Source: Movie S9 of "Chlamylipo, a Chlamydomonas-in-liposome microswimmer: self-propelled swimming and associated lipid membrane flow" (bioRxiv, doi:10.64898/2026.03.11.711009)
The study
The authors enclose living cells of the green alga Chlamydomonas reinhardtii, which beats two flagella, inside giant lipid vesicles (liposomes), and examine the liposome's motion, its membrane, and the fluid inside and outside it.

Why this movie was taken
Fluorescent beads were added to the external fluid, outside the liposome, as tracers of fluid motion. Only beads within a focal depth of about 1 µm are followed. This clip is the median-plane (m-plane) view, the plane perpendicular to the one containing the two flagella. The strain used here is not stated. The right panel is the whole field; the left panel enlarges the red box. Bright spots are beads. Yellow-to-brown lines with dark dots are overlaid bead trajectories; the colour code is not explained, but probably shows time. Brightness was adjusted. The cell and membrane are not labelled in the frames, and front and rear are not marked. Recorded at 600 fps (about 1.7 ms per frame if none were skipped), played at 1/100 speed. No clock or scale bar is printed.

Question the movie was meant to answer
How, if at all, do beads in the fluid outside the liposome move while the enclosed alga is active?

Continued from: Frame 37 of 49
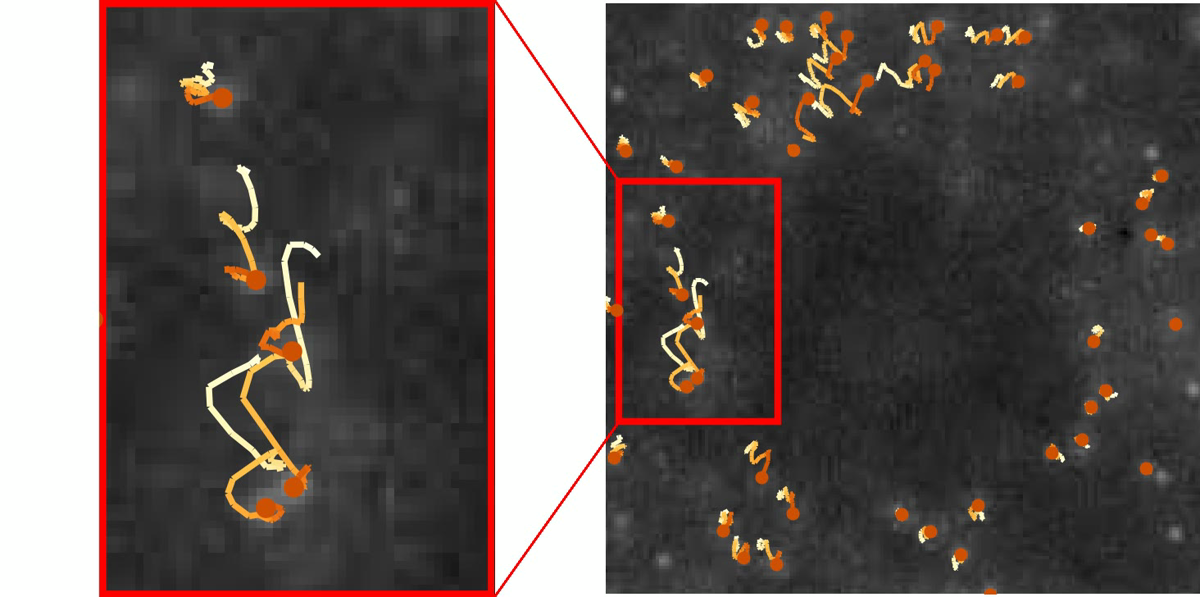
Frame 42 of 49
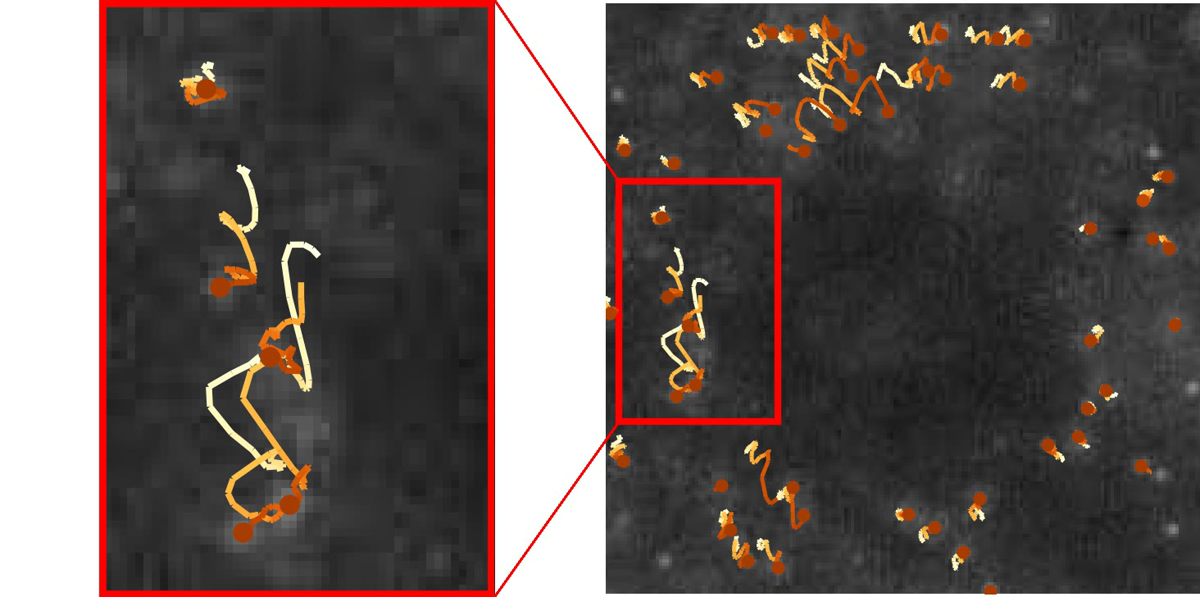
The alga drives a third cycle, but its strongest flow now runs along the flanks of the enlarged side. Beads above the vesicle near its edge sweep inward and toward the far side in long runs. A bead near the edge below the enlarged area makes its longest run yet, forward, then curving inward over the last frames. By contrast, the once-nearest bead, which made two long forward runs, only creeps forward, then turns outward, and the newly tracked bead moves forward and inward for two frames, then reverses outward.

Lower far-side beads edge inward, much as 16 frames earlier, so the rhythm persists and the forcing has not stopped. The two long runs lead away from the enlarged side around opposite sides of the vesicle, as two flagella sweeping the membrane on both sides might produce. Free cells roll about their long axis at 1 to 2 Hz [PMC7617974], so 70 ms allows a turn of roughly 25 to 50 degrees. The cell has probably turned enough inside to shift where it pushes, although bead depth and distance from the membrane also affect each run.

My idea of a fixed drive carrying each bead equally every cycle now looks wrong: transport continues, but varies with place and cycle.

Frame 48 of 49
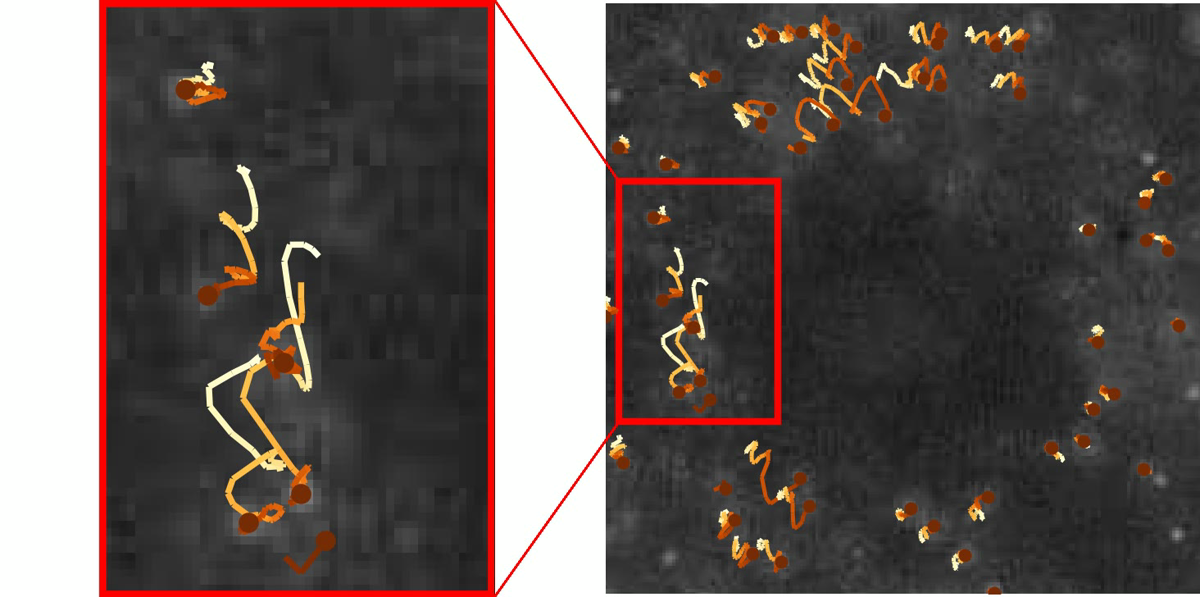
The alga's third drive cycle is now winding down into its weak return. Along the enlarged side, the two leading beads creep inward and slightly backward, while the two rearmost shift outward. Beads below that side move inward and lower far-side beads edge outward, as they did 16 frames earlier. The vesicle therefore probably repeats much of its shape change every 27 ms, even though the strongest flow has moved.

The newly tracked bead jumps forward, then back, in single frames without its neighbours. Viscous flow would carry them together, so this is probably poor localisation or motion in depth, and its path is weak evidence for my shifted inflow boundary. Another bead, just tracked ahead, steps inward, but too briefly to show a trend.

Over nearly three cycles, about 80 ms, the outer fluid has oscillated, and some near-side beads have kept a net forward displacement. Force thus probably crosses the membrane through a non-reciprocal deformation, though lipid dragging remains possible. The unseen flagella and membrane leave that mechanism inferred.

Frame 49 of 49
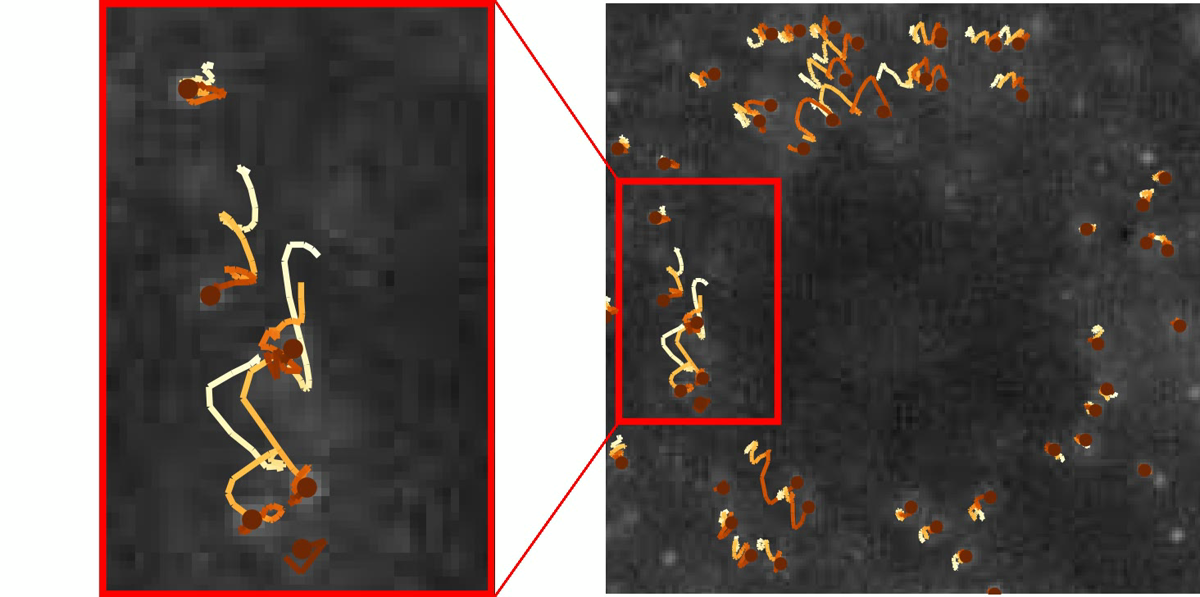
The alga's third return stroke is under way but still weak, so the movie ends with the cycle unfinished. In this single frame interval, the once-nearest bead and the bead ahead of it both creep backward and toward the vesicle. Several beads above the vesicle edge outward and a few on the far side edge inward, as in the first return, which fits a vesicle-wide shape change better than a local disturbance.

The newly tracked bead makes a larger step backward and inward. The bead most recently tracked steps back outward, against its close neighbours, so its earlier inward step was probably localisation error or motion in depth rather than flow.

One frame cannot show how much this return will undo. Neither the once-nearest bead nor the bead ahead has come near its starting point, so net forward transport persists on this side. Over about 80 ms, fluid outside the liposome oscillated and drifted locally, probably driven through membrane deformation that does not retrace itself.

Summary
A single Chlamydomonas cell sealed in a lipid vesicle probably drives the outer fluid by deforming the membrane, as its flagella cannot touch that fluid. Flagella and membrane are unseen here, so this is inferred from the beads; in Movie S5, a labelled vesicle of the same study, the membrane is repeatedly raised into protrusions. During the first 12 ms, beads by the enlarged side are pushed outward, then run along the vesicle edge, while neighbouring sectors around the vesicle move alternately inward and outward, as expected if a vesicle of nearly fixed volume changes shape. The run slows by about 17 ms and reverses weakly by 27 ms. A second drive starts near 33 ms and a third near 60 ms, giving a cycle of about 27 ms. The first two returns each recover only about a fifth of the leading bead's run. In viscous fluid, such incomplete retracing probably reflects a non-reciprocal boundary motion. In the third cycle the push weakens beside the enlarged area and strengthens on both flanks of it, above and below, and the movie ends at 80 ms during a third return.

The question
Beads outside the liposome do move. They oscillate, and some also drift step by step. Oscillation is clear: paths turn repeatedly, and similar sector patterns recur about 16 frames apart (frames 8 and 23). Net transport shows in frames 23, 37 and 49, where beads beside and above the enlarged side lie well away from their starting points, while far-side beads move little. The movie therefore answers clearly that outside fluid moves in this plane during these 80 ms. It answers only partly how: it shows neither flagella nor membrane, includes no inactive-cell control, covers fewer than three full cycles, and cannot separate membrane deformation from lipid dragging. The drift is not a fixed stream: in the flagellar-plane clip (Movie S10), from the same recording immediately afterwards, beads on the same side drift the opposite way.

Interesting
1. Beads above the vesicle drift toward the far side while those beside it drift the opposite way around, so flow diverges between them. This argues against simple rolling and could be a propulsive surface flow. The reversal beside the vesicle in Movie S10 suggests that the drift depends on which plane of the cell is in view. Confidence is moderate. Test: map cycle-averaged flow in three dimensions against the cell's rotation angle, while tracking the liposome's motion.

2. The cycle, near 37 per second, is slower than a typical free-swimming beat. It persists over the 1 s recording (Movie S11), so confidence in it is good. The labelled vesicle in Movie S5 deforms near 50 per second, so enclosure alone need not slow the beat; this cell may be slow or more heavily loaded. Confidence in the cause is low. Test: image flagella and beads together, before and after encapsulation, across vesicle sizes and in slow-beating dynein mutants.

3. The strongest push leaves the enlarged side for its flanks in the third cycle. The cell has probably turned: free cells roll at 1 to 2 Hz [PMC7617974], and the authors label the view as flagellar-plane right after this clip. Confidence is moderate, because bead depth and distance also matter. Test: label the membrane and track cell orientation with the beads, comparing immobilised or flagella-less cells and vesicles of different tension.

